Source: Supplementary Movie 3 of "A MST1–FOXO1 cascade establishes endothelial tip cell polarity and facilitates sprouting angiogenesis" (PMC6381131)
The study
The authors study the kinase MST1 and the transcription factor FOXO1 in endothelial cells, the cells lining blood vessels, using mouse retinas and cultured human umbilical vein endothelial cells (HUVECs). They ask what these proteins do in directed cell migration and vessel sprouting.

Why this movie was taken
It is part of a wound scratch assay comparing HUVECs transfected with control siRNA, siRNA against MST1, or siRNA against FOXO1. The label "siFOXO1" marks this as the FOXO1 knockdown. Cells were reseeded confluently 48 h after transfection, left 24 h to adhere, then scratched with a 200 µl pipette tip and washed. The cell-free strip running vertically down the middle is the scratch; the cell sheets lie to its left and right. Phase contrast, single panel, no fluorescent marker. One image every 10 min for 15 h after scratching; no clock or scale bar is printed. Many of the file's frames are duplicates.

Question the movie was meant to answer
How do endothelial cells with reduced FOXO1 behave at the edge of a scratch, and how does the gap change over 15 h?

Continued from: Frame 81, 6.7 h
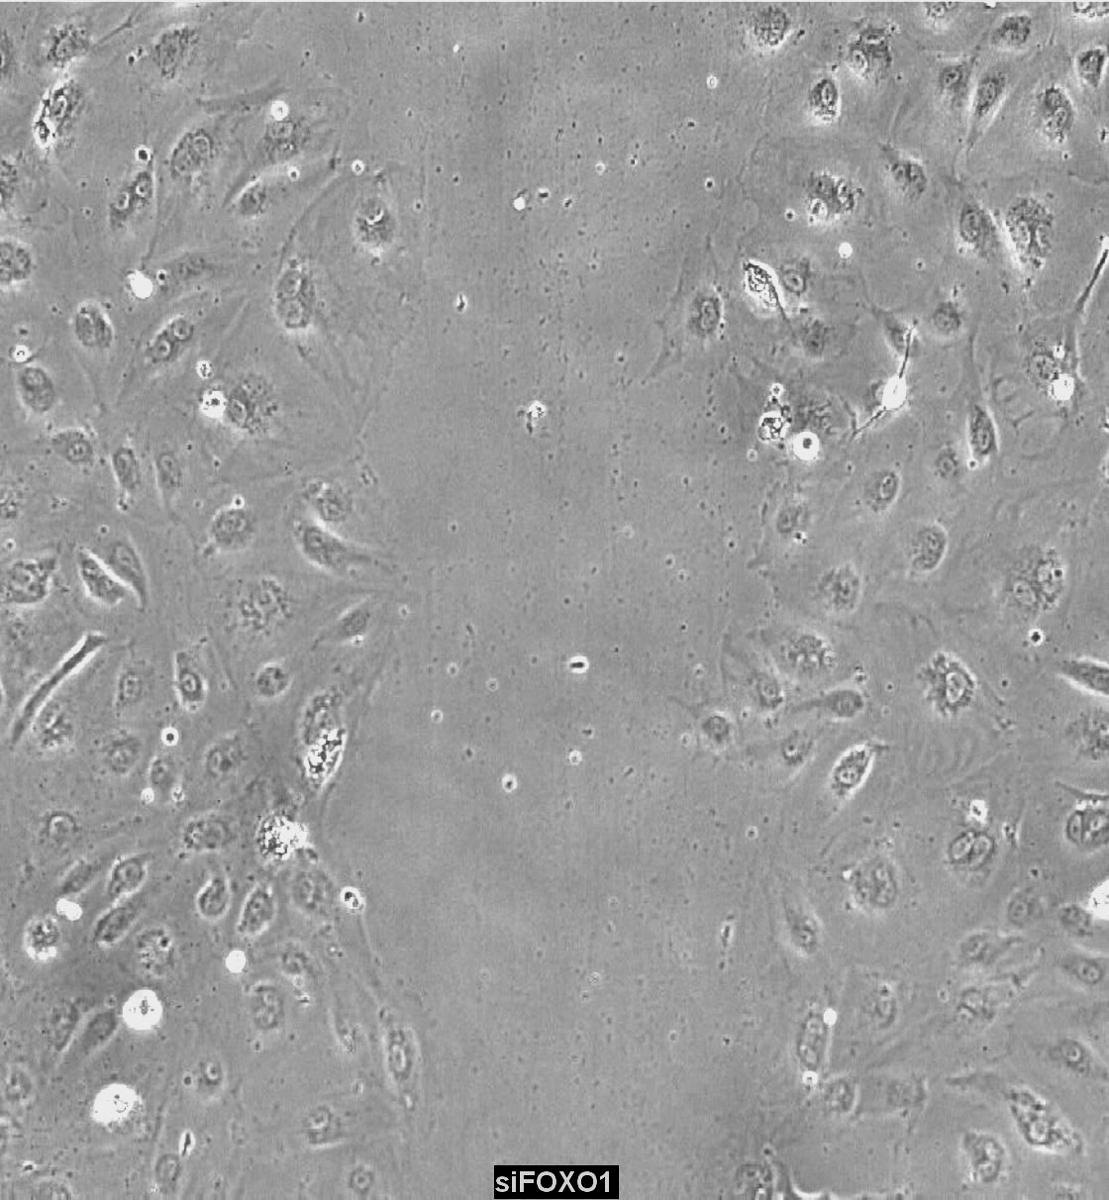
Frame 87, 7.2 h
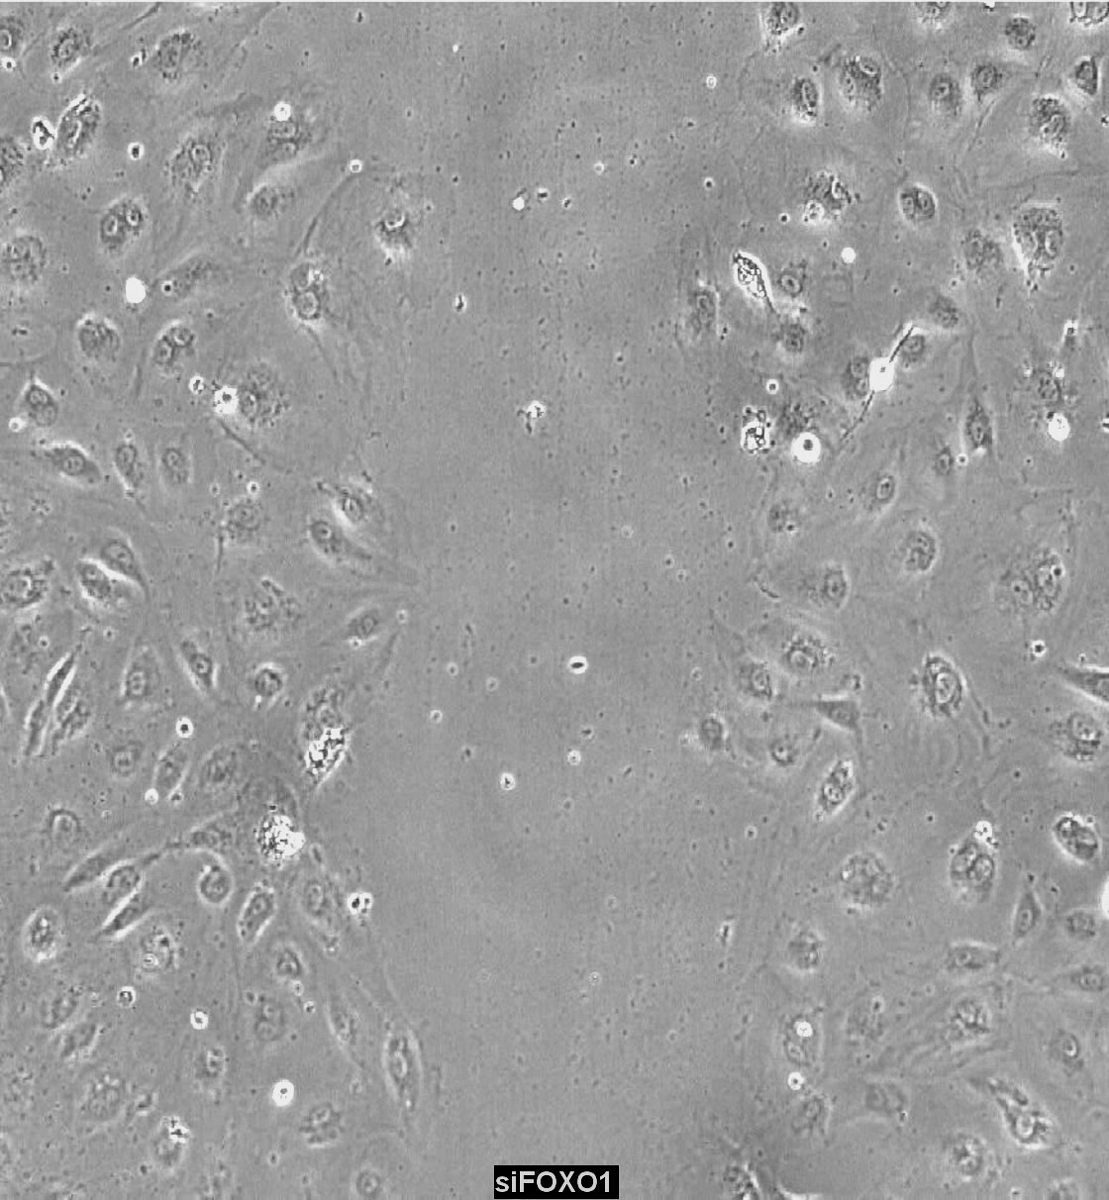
The FOXO1-depleted border cells now differ mainly in whether a protrusion is held long enough to pull the body after it. At the upper left, the cell that spread first keeps its broad, thin front extending while its nucleus follows, and the nucleus behind it also shifts gapward. This is the best evidence here for a working cycle of Rac-driven protrusion, adhesion and myosin traction. Midway down that border another nucleus advances, and the tapered process beside it lengthens.

On the upper right border, the former spindle's pointed fan withdraws and the cell narrows along the wound edge with little nuclear advance, so that gain was transient. Its adhesions probably failed to stabilise against contraction, though only a control could tie this to FOXO1 loss. The small cell farther down stays nearly stalled.

Behind both borders, cells still turn, shorten and shift, so motility isn't the limit. The withdrawn fan is a local loss; the gap as a whole still narrows by a few per cent of its original width.

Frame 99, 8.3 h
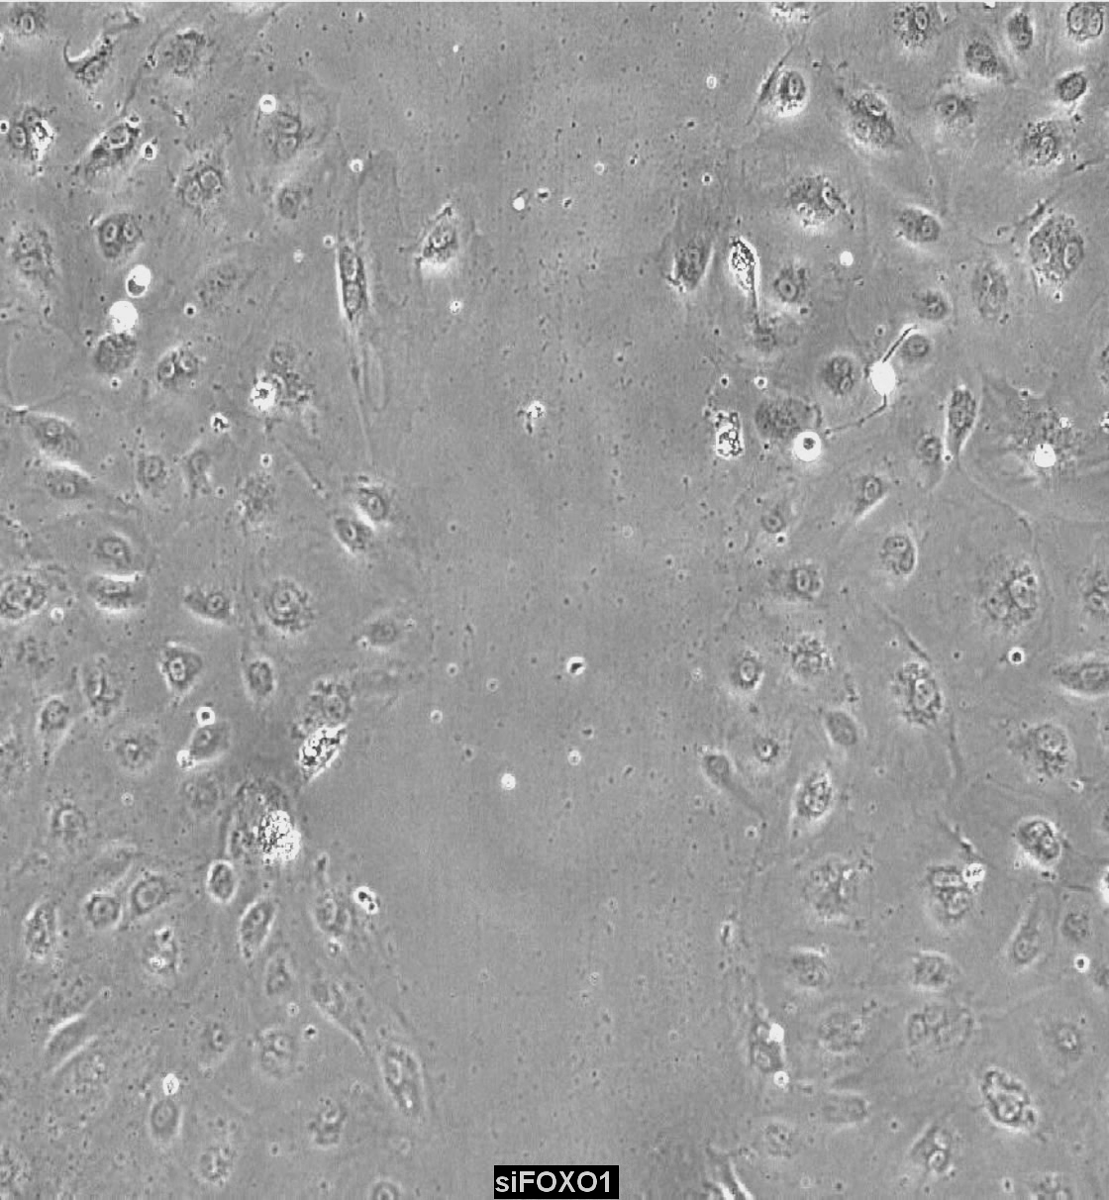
The FOXO1-depleted leader at the upper left completes the step its held protrusion had set up. Its nucleus moves about its own length into the gap in fairly steady steps through the hour, while its spread body becomes more compact from about 8.0 h. The front gains less than the nucleus, as expected if myosin contraction is pulling the body up to adhesions already made.

The cell behind it, which has two nuclei, moves gapward almost as far but narrows from 7.8 h into a long spindle along the wound edge, with processes at both ends. Two opposed anchorages probably stretch it, diverting traction sideways. Midway down this border, paired nuclei advance modestly.

On the upper right, the cell whose fan withdrew glides mainly along the edge with only a slight inward gain. The small cell farther down also elongates and slides along the edge, trailing a new tail, so its stall has ended without real closure. One bright, contracted body shifts gapward as the cell behind spreads, so such bodies aren't all fixed obstacles. Small steps on both sides nevertheless add up: the gap loses about a tenth of its original width in this hour, more in its upper half, but stays open.

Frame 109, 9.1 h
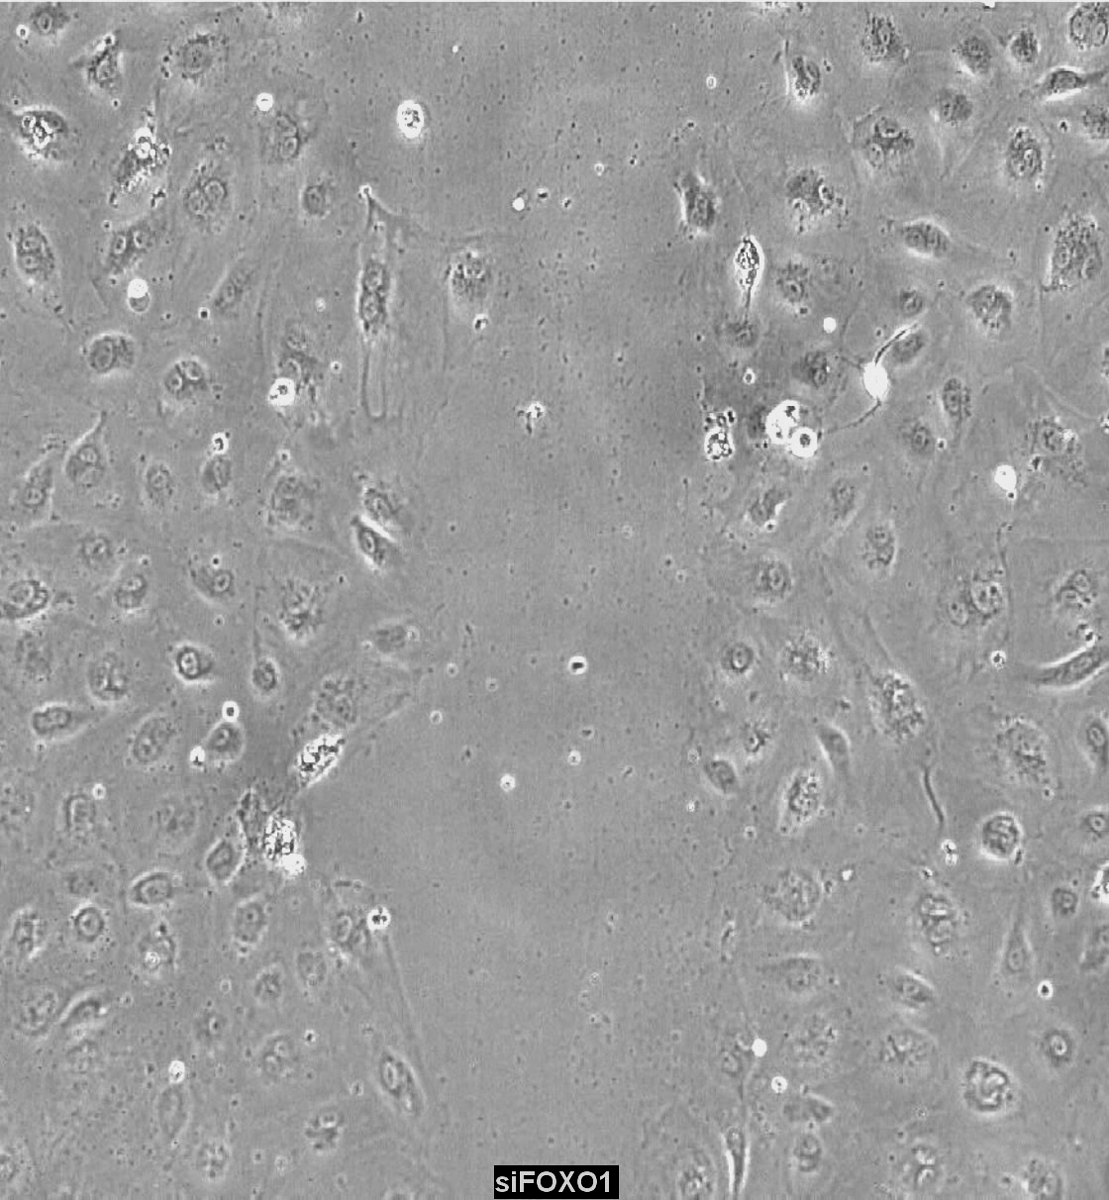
The FOXO1-depleted leader at the upper left has begun a second step: its nucleus shifts farther inward, though almost as far along the edge, while its compact body flattens again. Renewed Rac-driven spreading after myosin traction would fit, so the migration cycle can repeat. The spindle behind it widens, draws in its long rear process and opens a small fan toward the leader as its nucleus moves gapward. Releasing one anchorage probably freed traction that had been pulling it sideways.

The right border again converts motion poorly. At the top, the cell whose fan withdrew moves along the edge, mainly after 8.5 h, and ends slightly farther from the gap. The small cell below loses its tail with almost no nuclear gain, so rear release alone doesn't drive advance. Near the bottom, a flat cell spreads into the gap and another moves inward.

A bright body appears after 8.9 h near the right border; a nucleus remains visible beside it, favouring a settled detached cell, though rounding isn't excluded. The gap stays open.

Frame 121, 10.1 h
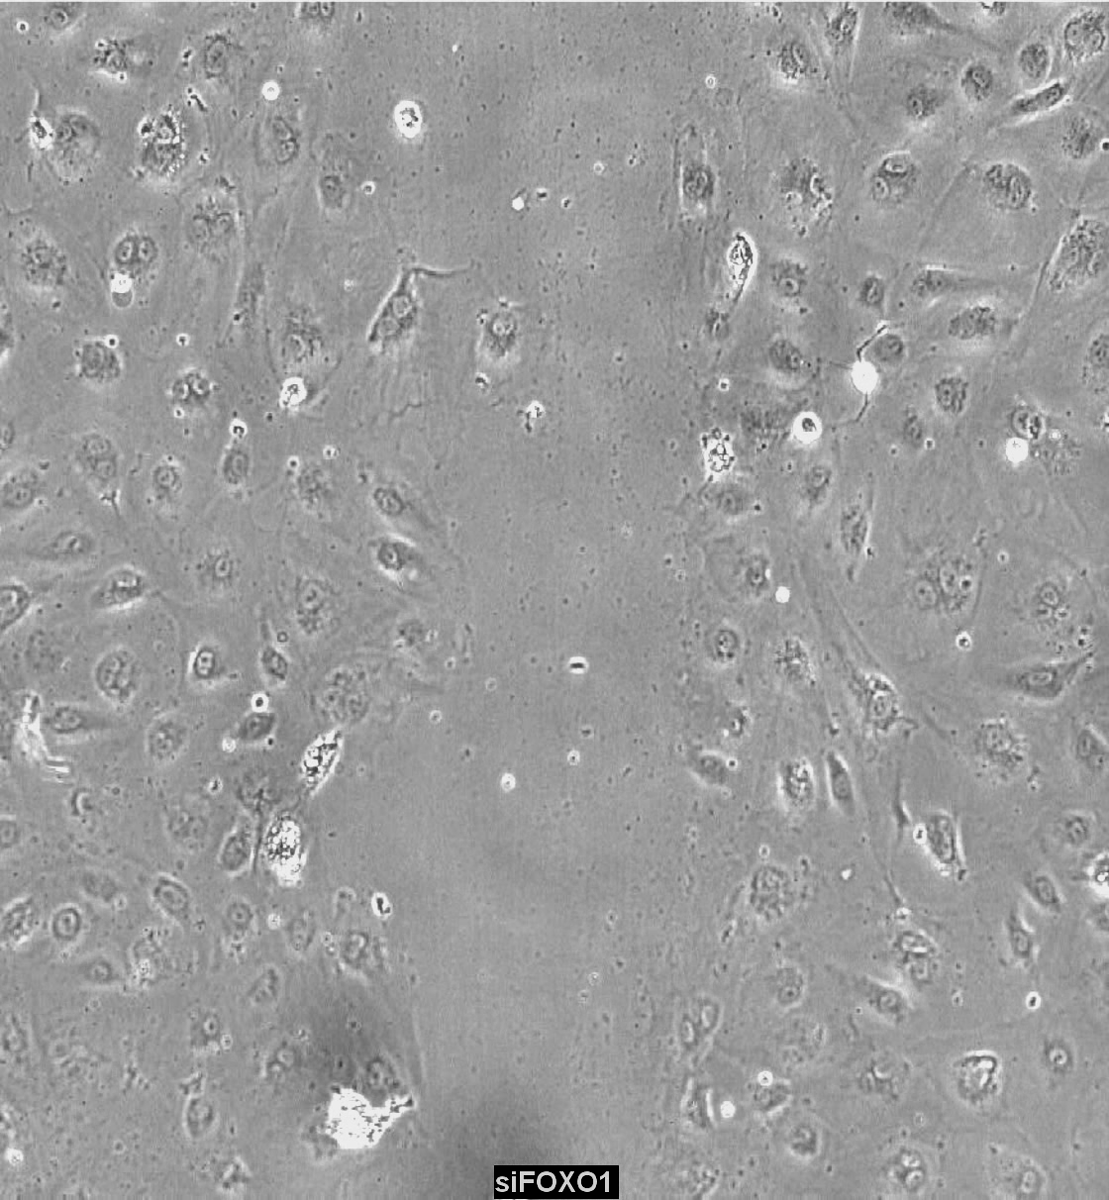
The FOXO1-depleted sheets keep making inward steps, now on both sides. At the upper left, the leader's nucleus again shifts into the gap, but after about 9.6 h it travels more along the edge than inward, so repeated migration cycles don't guarantee a straight path. The spindle behind it swings its upper process toward the leader and appears to touch it around 9.4–9.7 h, then loses contact by 10.1 h, so any junction there was brief. Meanwhile the spindle shortens and its nuclei move gapward. It now has a broad, ragged sheet below, probably because one anchorage released and Rac-driven spreading resumed.

Midway down this border, nuclei advance modestly, while a neighbour's tapered front withdraws, so holding protrusions remains unreliable.

On the right, a cell below the bright, contracted one moves about a nucleus length inward, and a neighbour follows less far. The uppermost border cell again elongates and glides along the edge. The bright body that appeared there by 9.1 h is soon gone, supporting a detached cell. The clump over the lower-left spindle appears suddenly and out of focus, probably floating material. The gap stays open.

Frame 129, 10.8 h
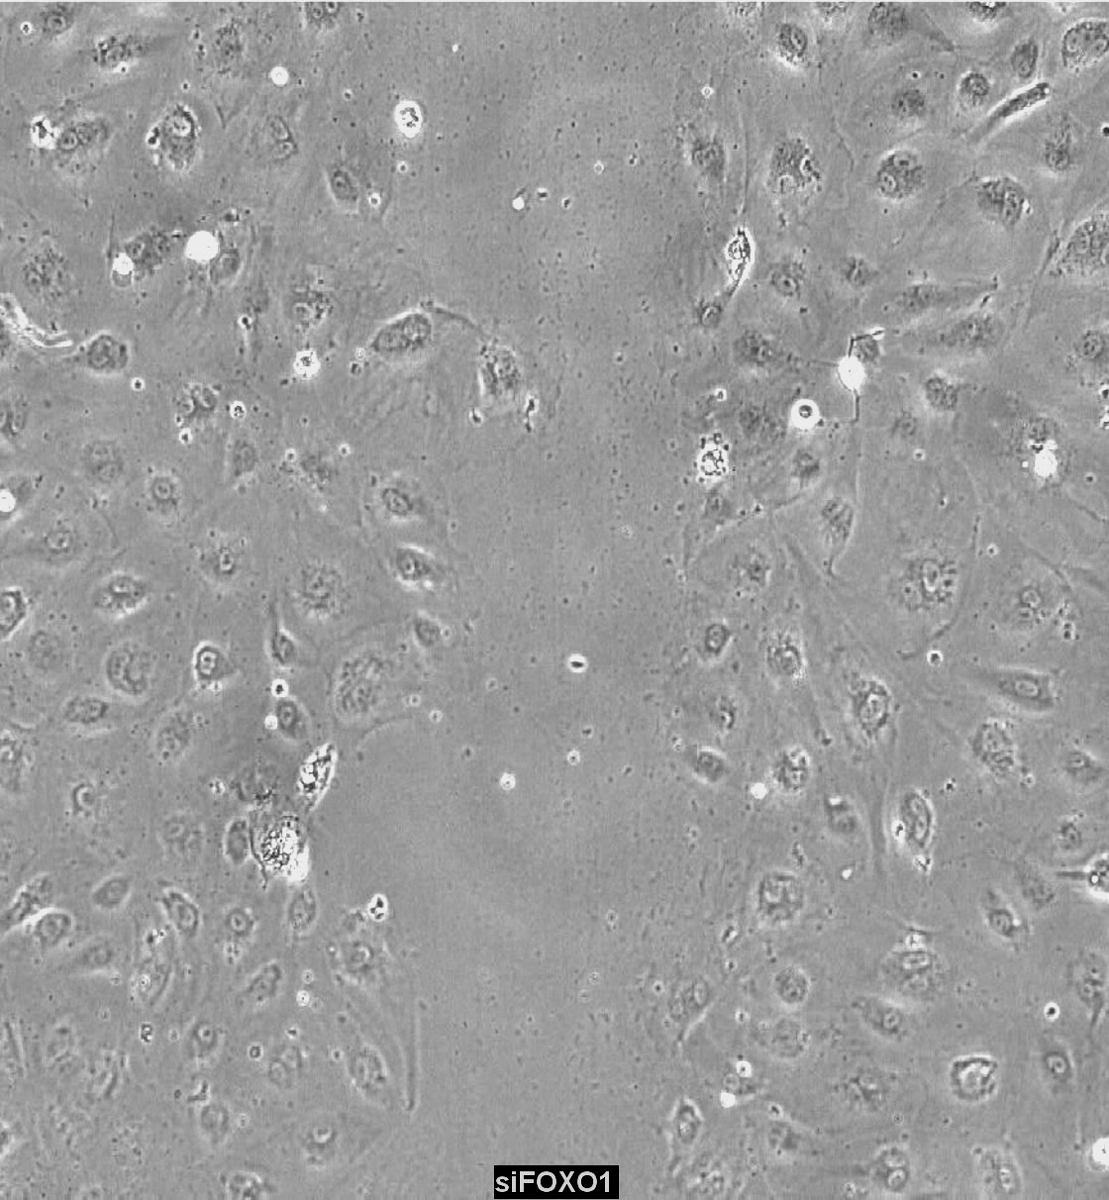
The FOXO1-depleted cells still move, but the upper-left leader's body has lost its inward direction. Its nucleus travels about its own length along the wound edge, fastest toward 10.8 h, with no gain into the gap. Its thin margin does reach inward, spreading past a small bright particle that has lain in the gap since the start; from about 10.6 h the particle is pulled out of shape, so the cell is gripping it. The former spindle behind it shortens and turns its long axis toward the leader, and its thin process again appears to reach the leader. They could be re-forming a junction that transmits pull, but phase contrast cannot distinguish this from overlap.

Slower advance continues midway down the left border. Several nuclei shift a fraction of a cell width inward, and a large cell moves gapward with a thin curved margin, consistent with protrusion and traction working together.

On the right, the uppermost cell again slides along the edge and slightly away from the gap. A cell midway down extends a pointed process while its nucleus gains little. The lower-left clump is gone by 10.4 h, exposing the intact stretched cell beneath and confirming floating material. The gap narrows only slightly.

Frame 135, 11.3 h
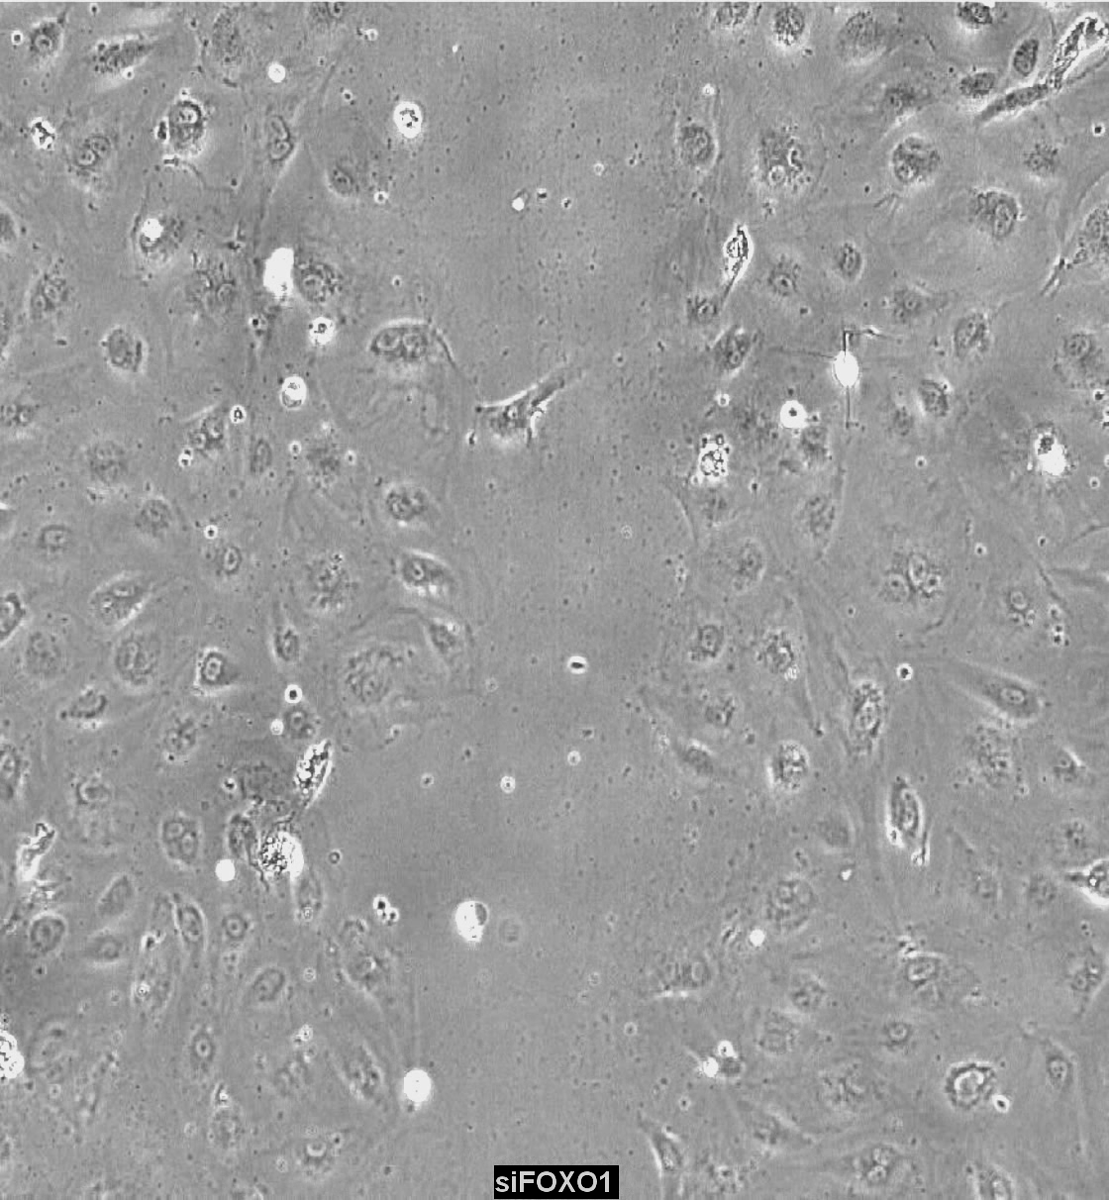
The FOXO1-depleted leader at the upper left puts out an inward process while its body keeps moving along the edge, so it has not lost the ability to polarise. Its nucleus travels mostly along the edge; by 11.1 h the body has turned and narrowed over the bright particle it gripped, and by 11.3 h a tapered process runs past that particle to about mid-gap while the nucleus gains only a little inward. Rac-driven protrusion probably leads again, with short rear spikes marking adhesions not yet released.

The follower's thin process stays in contact with the leader's rear. A junction or simple overlap are both possible; if it is a junction, it could hold the leader back or carry pull to the follower. The follower keeps its broad sheet, but its nuclei barely move, so no towing is evident.

Midway down the left border, nuclei again creep inward. On the right, the small cell extends a pointed front gapward and a cell near the bottom elongates and moves inward, while the uppermost cell reverses its drift slightly.

The bright bodies newly seen in the gap appear suddenly and are probably floating cells, not migrants. The gap narrows locally but stays open.

